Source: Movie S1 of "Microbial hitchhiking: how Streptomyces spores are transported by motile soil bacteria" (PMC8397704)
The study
The authors ask whether and how spores of the soil bacterium Streptomyces coelicolor interact with flagellated soil bacteria such as Bacillus subtilis, using agar plate assays, light microscopy, electron microscopy and mutants.

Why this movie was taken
It belongs to the fluorescence microscopy part, where spores were filmed with and without B. subtilis. From the text, this should be the sample of spores alone, with no B. subtilis added; the file's caption gives only its number, so this is likely but not certain. Spores were stained with the fluorescent styryl dye FM2-10 (green, GFP filter), rinsed in LB and placed between a glass slide and coverslip on a Zeiss Axioscope A1 fluorescence microscope. Any B. subtilis in this series were not labelled themselves. Single panel, 50 frames. Frame interval, total duration and scale are not given, and no clock or scale bar is visible in the first and last frames.

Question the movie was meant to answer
What do the labelled spores do over time in this preparation; do they change position, and if so, how?

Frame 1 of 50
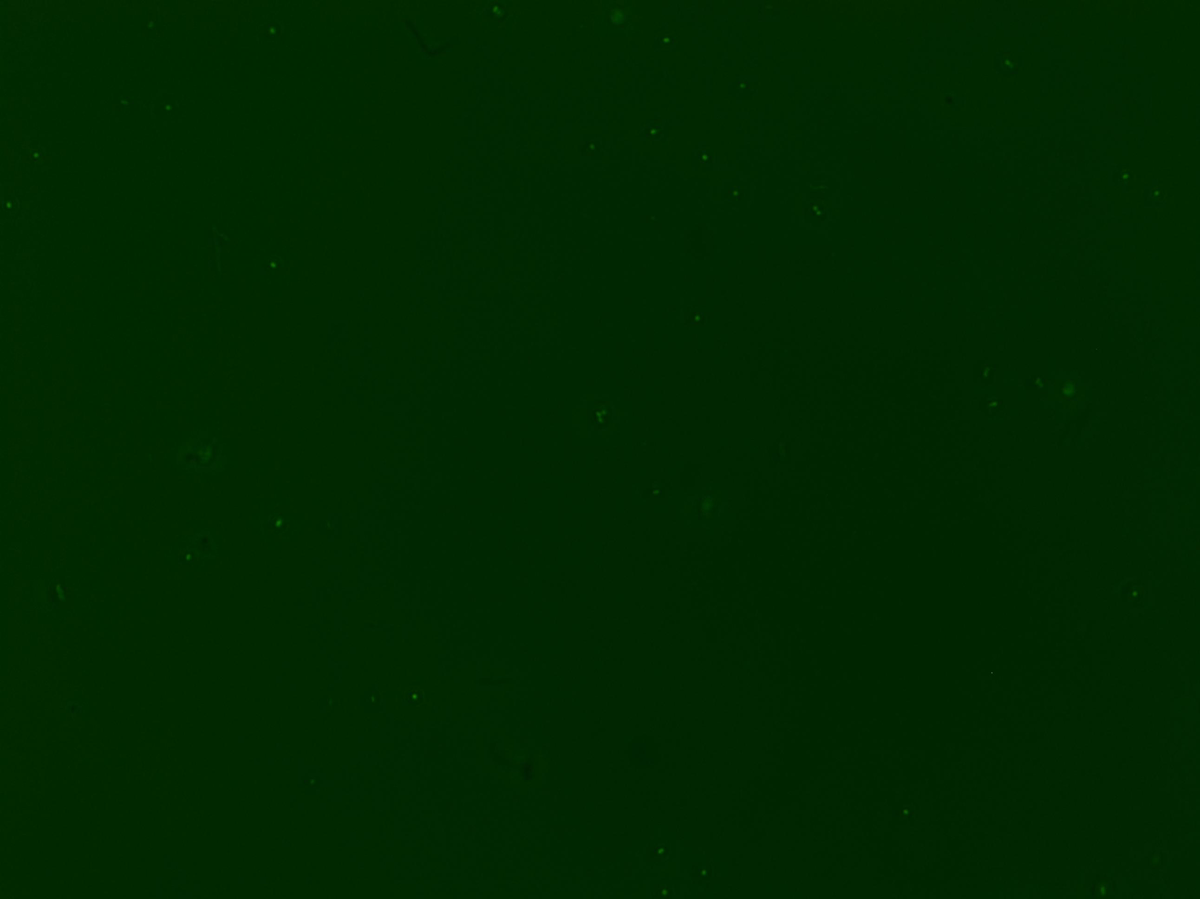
Streptomyces coelicolor spores are the dispersal stage of a filamentous bacterium that has no flagella. Aerial hyphae divide into chains of thick-walled, largely dormant spores, whose outer surface is known from other work to carry a water-repellent sheath of rodlin and chaplin proteins. A spore has no motor of its own, so in liquid it should only jiggle by Brownian motion, settle, stick to glass or ride a current, whereas B. subtilis swims with rotating flagella. The experiment asks whether spores change position, and this sample, probably spores without B. subtilis, would set the baseline: any displacement here must come from diffusion, flow or an unrecognised carrier.

At the start the spores are sparse and well dispersed. Most are single compact points, marked by FM2-10, a dye that fluoresces once it inserts into lipid or hydrophobic surfaces. A few sit as pairs or a small cluster, probably fragments of spore chains that never separated or spores adhering to each other. Larger, dimmer spots are probably spores or clumps lying above or below focus. Several faint elongated bodies could be short chains, hyphal fragments or rod-shaped cells; the frame cannot settle which. One frame also cannot show whether anything is moving.

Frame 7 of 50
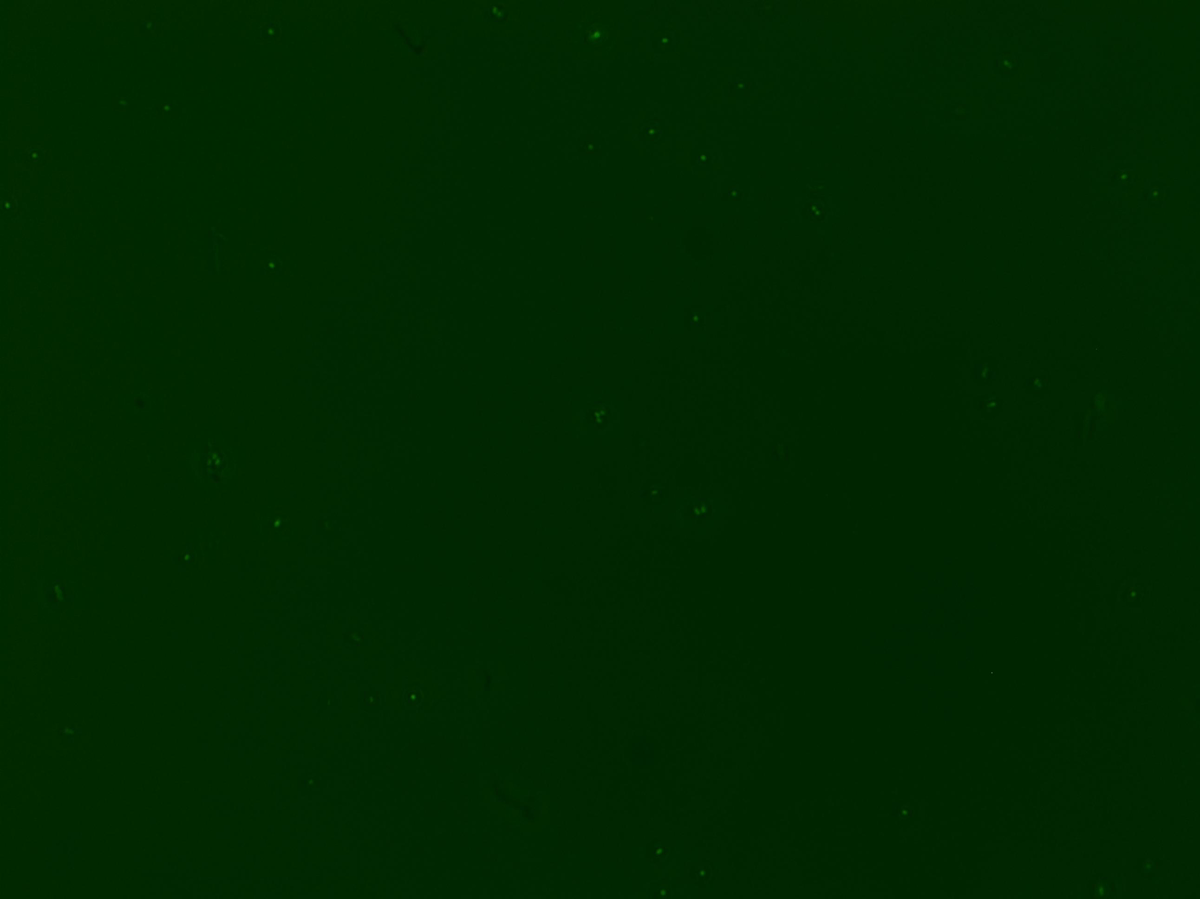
Most spores hold their places, so they are probably stuck to the glass: the singles, pairs and central cluster keep their spacing and orientation, apart from a shift of less than half a spore width shared by all, which is drift of the preparation. They do not even jiggle noticeably, as freely suspended spores should.

The exceptions are bodies still loose in the liquid. Two sharpen and stop: one on the left resolves into a small group by frame 5, another into a pair by frame 7, which supports reading the blurred bodies as out-of-focus spores or clumps. A third, near the upper edge, brightens, moves about six spore widths and is in place by frame 6. The one on the right wanders farther, fading and returning, and keeps a faint rod-shaped outline beside it throughout.

The movements differ in direction, which argues against one uniform current and fits Brownian motion with settling. No spore makes a swimming-like run. The rod by the right-hand body could be a hyphal fragment or an unlabelled bacterium; whether the two are joined cannot be told, and their shared motion is short and irregular.

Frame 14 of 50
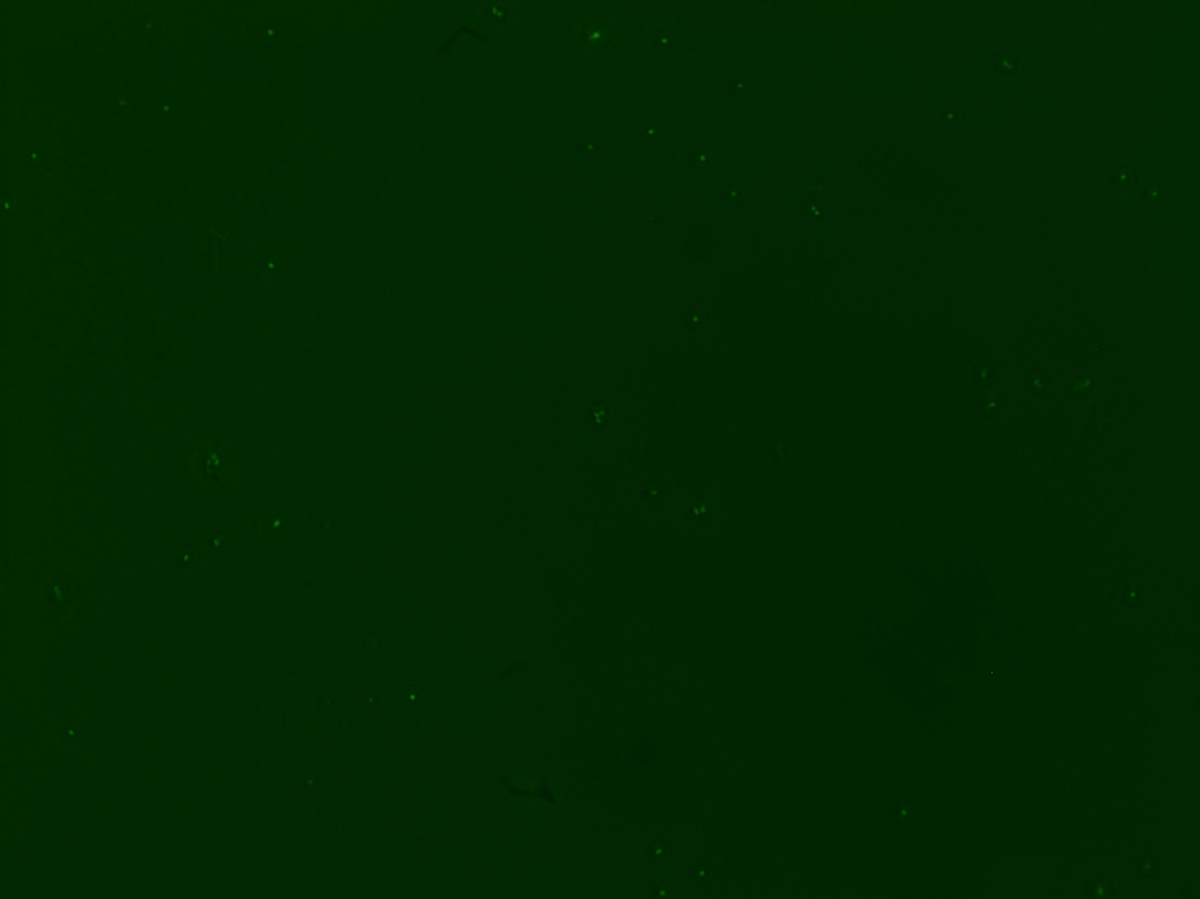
Loose spores appear to be leaving the liquid and settling onto the glass, where they stop. One near the lower left edge is a sharp, still point by frame 8. A single spore between the cluster at left and its neighbours brightens at frame 8 and holds its place from frame 11. Another, toward the upper right, flickers between dark and bright until it is sharp and at rest at frame 13. A spore above or below focus can therefore look dark, so a dark body is not necessarily an unlabelled one.

The wanderer on the right sharpens into an elongated body that turns as it goes and stops travelling at about frame 12, probably a short spore chain or pair catching on the surface. The faint rod that accompanied it stays alongside until then, and from frame 13 a gap opens between them. If they were joined, the link was weak; they may only have drifted side by side.

Arrival followed by rest favours settling and adhesion, perhaps aided by the sticky spore coat, over random drift alone. The already attached spores stay put, and no spore shows sustained, directed travel.

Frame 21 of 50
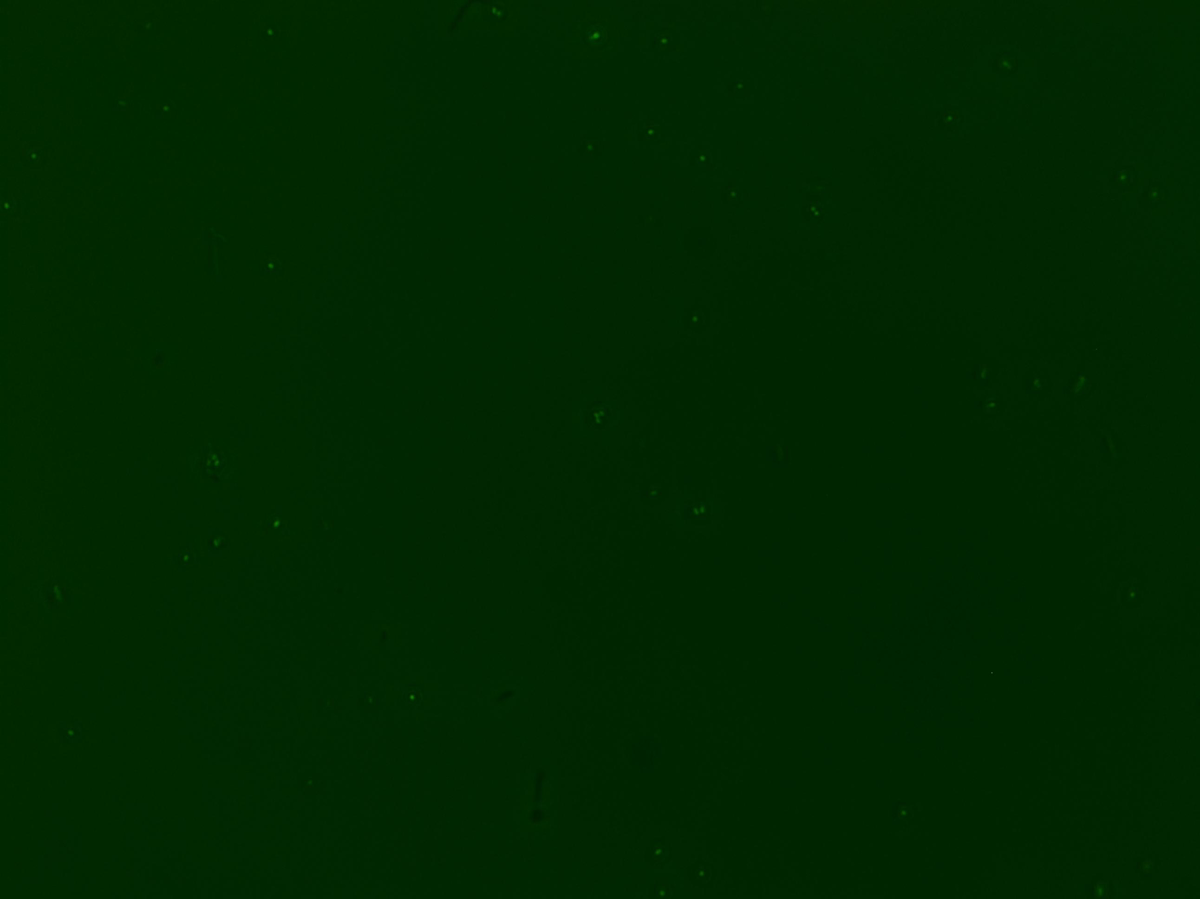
The attached spores stay where they settled, including the new arrivals, which supports adhesion to the glass. The elongated labelled body on the right is held at one place but free to swing: it rocks back and forth through roughly 70 degrees while its centre moves less than two spore widths, as a short spore chain or rod would if caught at one end and pushed by Brownian motion. The rod that accompanied it moves away and comes to rest by frame 20, and the labelled body does not follow it.

Several other bodies in the liquid look dark against the background glow. The clearest, a rod with a blob at one end near the lower edge, swings progressively from nearly horizontal to vertical with only a small displacement. The blob could be a spore out of focus, since the spore that settled at upper right also looked dark before it arrived; the thin part is probably a hyphal fragment or an unstained bacterium. A long, kinked dark filament tumbles near the upper edge, probably a piece of hypha. Slow pivoting cannot distinguish passive from active motion, but no spore makes a directed run.

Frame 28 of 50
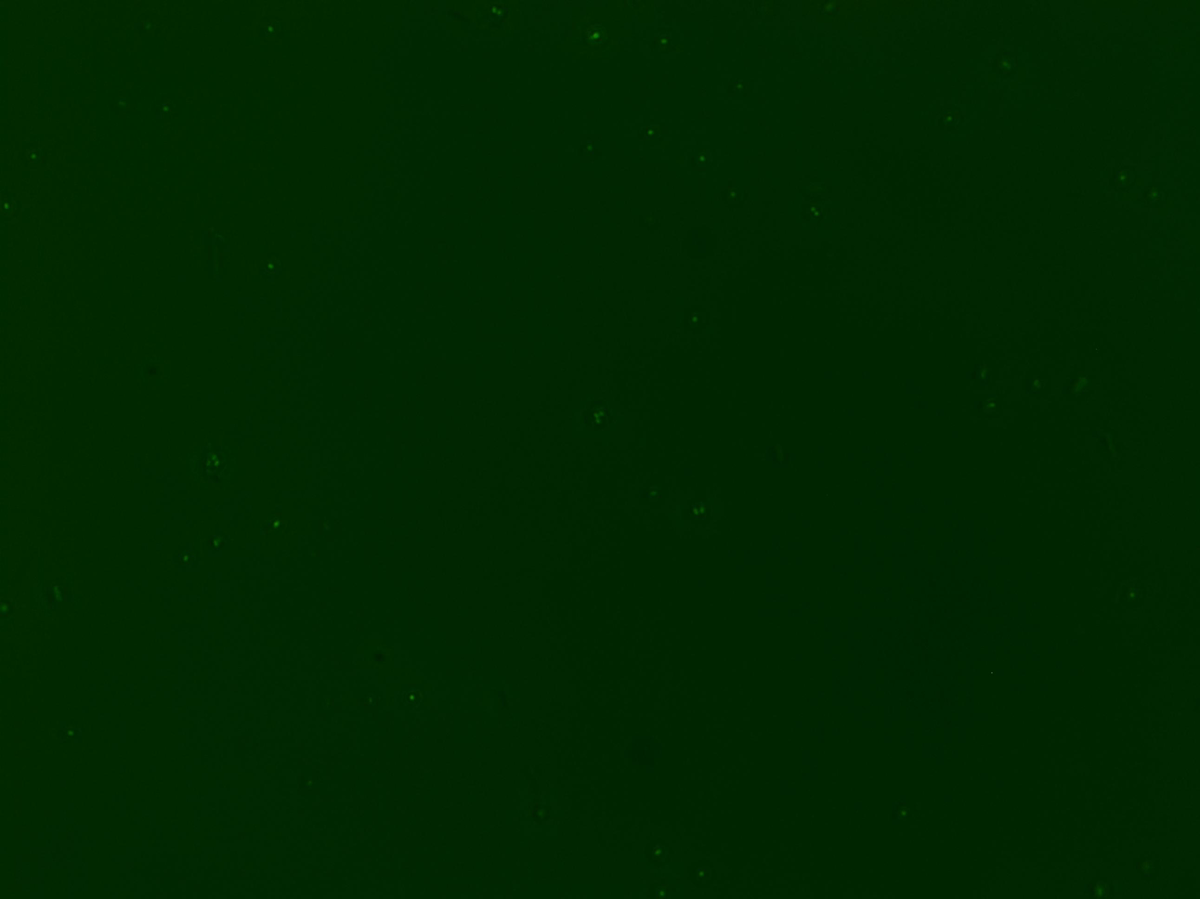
The rod-and-blob body near the lower edge turns out to include a probable spore. As it tilts and curves, its dark blob becomes a bright ring at frame 24 and a bright point with a dark rim at frame 28, with the faint rod still leading away from it. That is how a labelled spore would look as it approaches focus, so a spore and a thin rod are tumbling together, probably joined. The rod may be a hyphal fragment or an unstained bacterium.

Two small dark bodies near the isolated bright spore at lower left change orientation repeatedly and step about two spore widths per frame without a preferred direction; one shortens to a compact spot by frame 27, probably by tipping end-on. Such irregular turning and stepping favours passive motion over swimming, although non-swimming bacteria would look similar and the unknown frame interval could hide short runs.

The labelled body on the right makes its widest swing yet, through nearly 90 degrees at frames 21 to 23 and most of the way back, without leaving its place, so it is still tethered at one end. Two bright labelled bodies, probably suspended spores or clumps, now appear at the upper and left edges. The attached spores stay put.

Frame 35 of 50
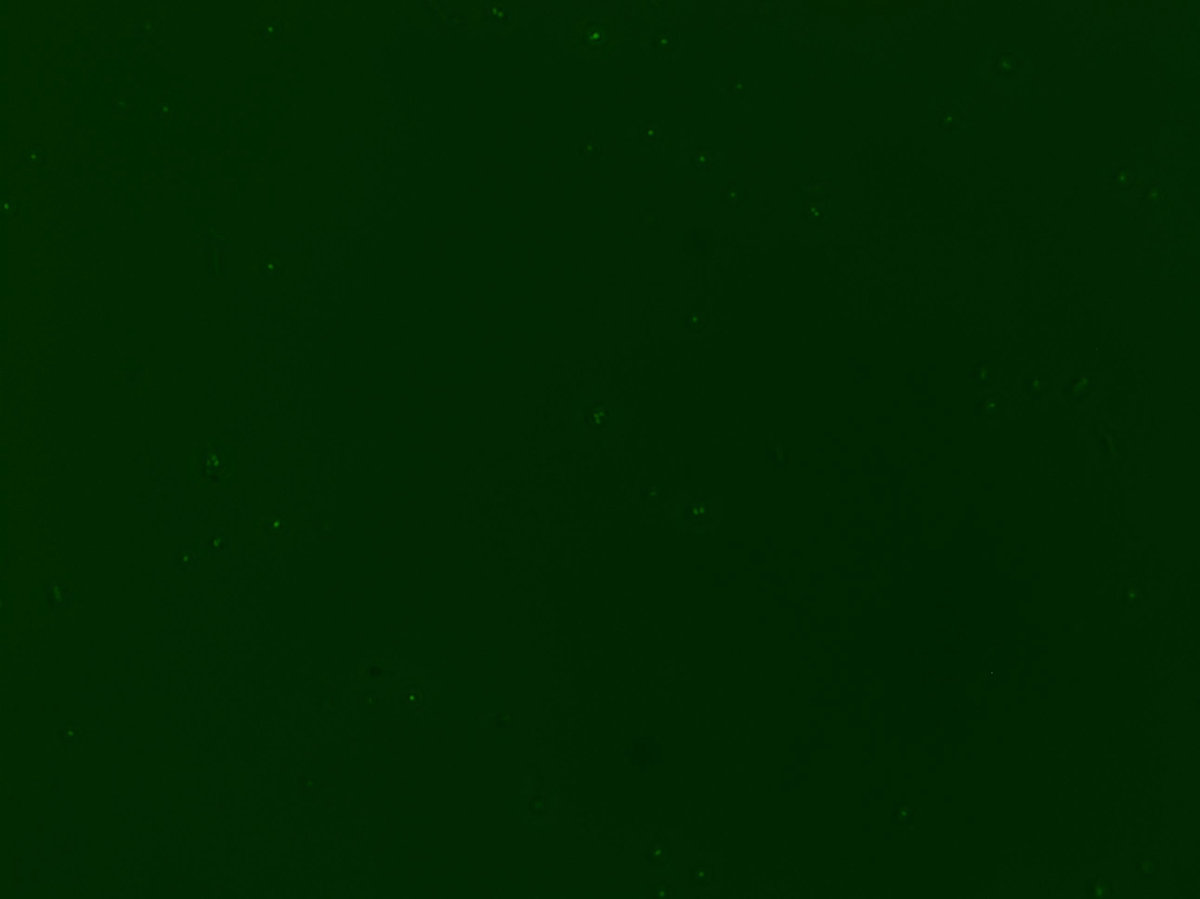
The system has split into a settled population and a few free or loosely held bodies, and only the latter move. The attached spores, pairs and clusters keep their places and spacing. The labelled elongated body on the right also keeps its place but goes on rocking through about 40 degrees, so it remains tethered at one end. The two labelled bodies at the upper and left edges are gone by frame 35, one after passing in and out of view; they never settled here, so they probably drifted out of the field or out of focus.

The small dark body near the isolated bright spore at lower left wanders back and forth within about four spore widths, with little net travel, as Brownian jostling would give, although the frame interval is unknown. The spore with its rod near the lower edge keeps brightening and dimming, so it is still hovering near the focal plane. The kinked filament has faded to a thin outline near the pair at the upper edge and is slowing, probably as it too reaches the glass. Other faint rod-shaped outlines, at upper left and on the right, stay fixed, so some rods, perhaps hyphal fragments, are also stuck. No attached spore is moved by any of them.

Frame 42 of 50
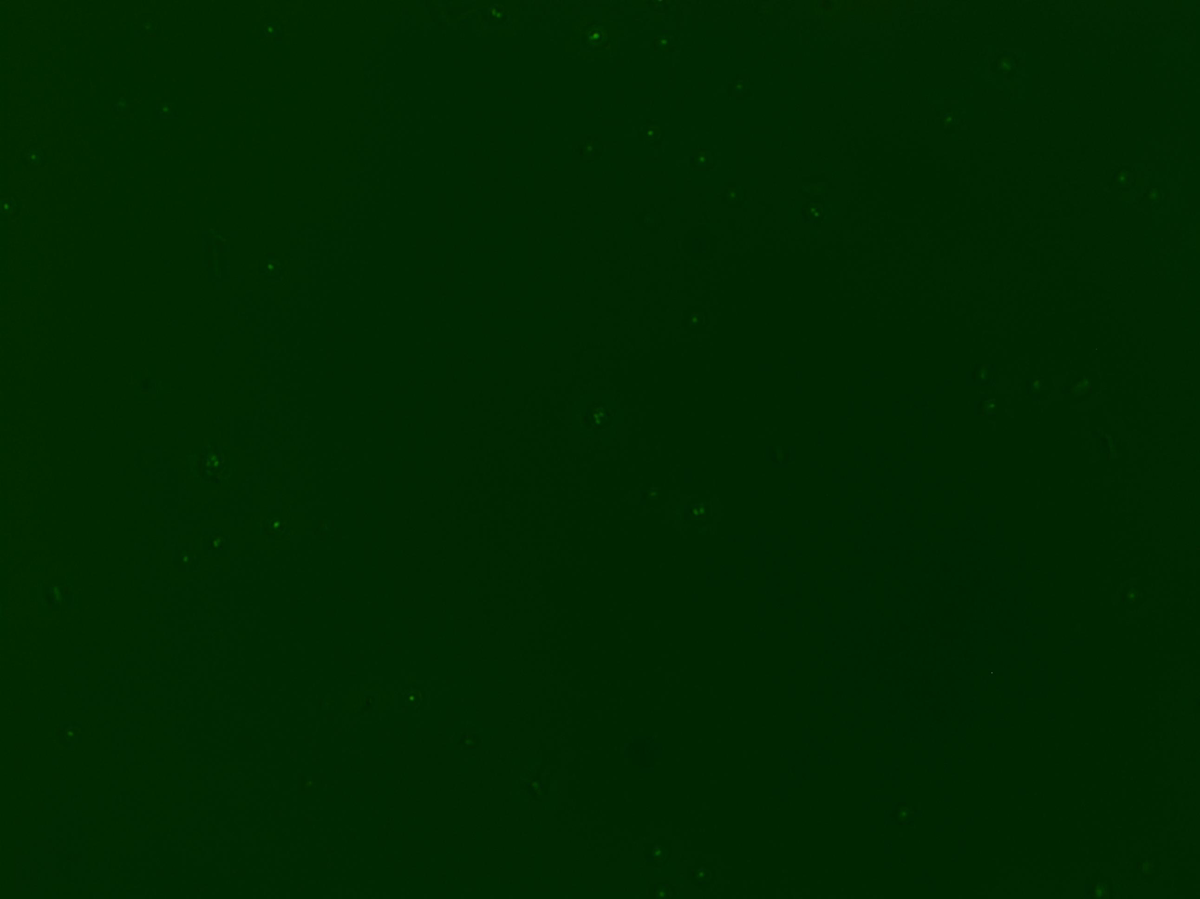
The liquid is still delivering an occasional body to the glass, while every spore already attached keeps its place. To the right of the isolated bright spore at lower left, one of the small bodies that had been tumbling as a dark rod brightens, moves about ten spore widths, reaches its final spot at about frame 38 and is a dim labelled point that holds its position through frame 42. Its track is briefly lost at frame 36, so its identity is likely rather than certain. It was probably a weakly stained spore or short chain that looked dark only because it was out of focus. Travel followed by arrest again suggests settling and adhesion.

The other small dark body drifts about eight spore widths, passes right beside the faint spore next to the isolated bright one, and is only a thin mark there at frame 42. The faint spore is not displaced, so nearness alone does not move an attached spore. The spore with the rod near the lower edge shifts a few spore widths and brightens. The body on the right still rocks in place. These irregular steps continue to fit Brownian motion or weak flow; no spore makes a directed run.

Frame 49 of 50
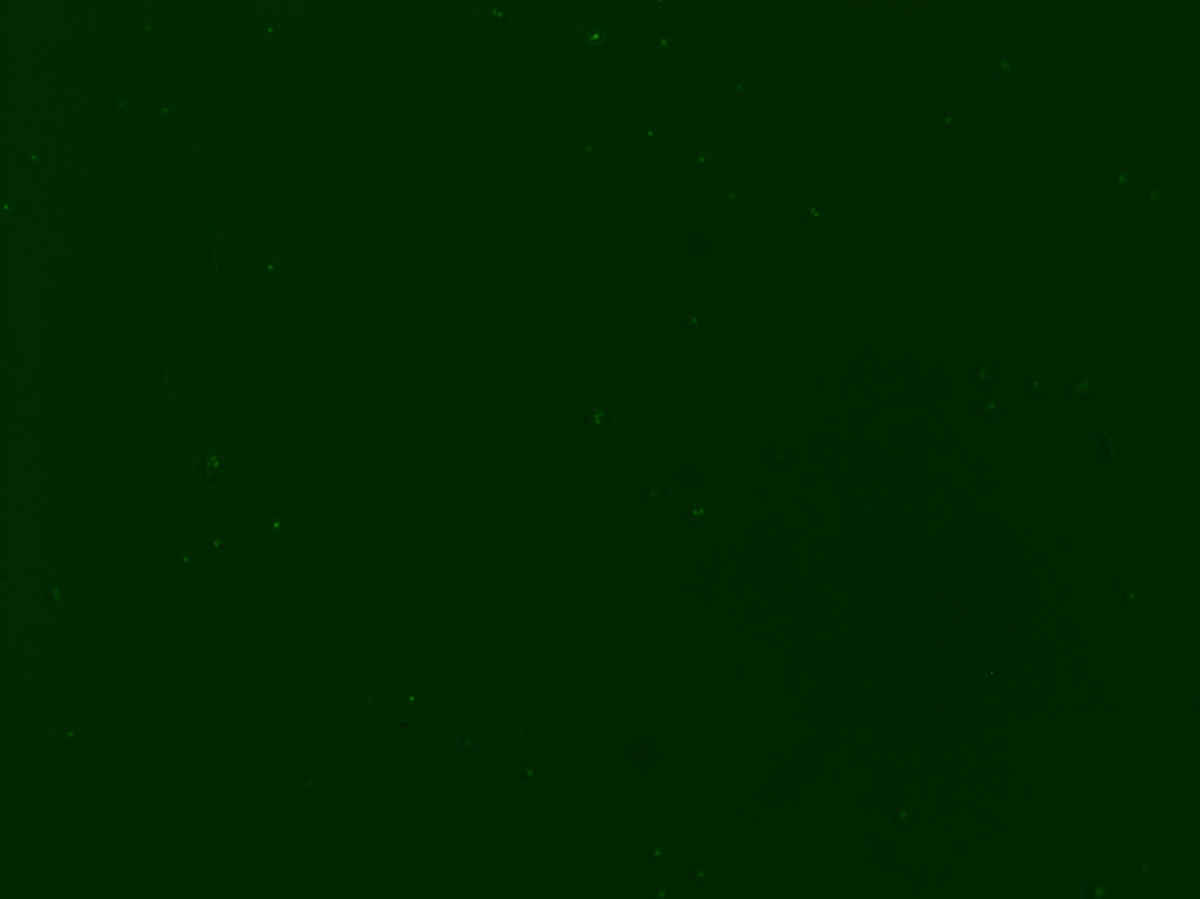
A spore settles onto the glass together with the rod it has been tumbling with. The labelled spore near the lower edge moves about three spore widths between frames 42 and 45, sharpens into a compact point and then stays put through frame 49. As it sharpens, the thin rod comes into view leading away from it, and from frame 45 both keep the same position and angle. The pair has tumbled as a unit since it was a dark rod with a blob, so the spore is probably bound to the rod, or the rod is a piece of hypha or germinated cell belonging to it. Their joint motion was irregular and ended close to where it began, so the rod did not transport the spore.

The dim point that arrived in the last interval still holds its place, which strengthens the adhesion reading. The small dark body moves on from the faint spore, passes just under the isolated bright spore at frame 46 and lies below it at frame 49; neither spore is displaced. The labelled body on the right keeps swinging about its fixed end. The attached pairs and clusters keep their spacing. Spores drift, tumble and probably stick; none shows sustained directed travel, as expected for cells without flagella.

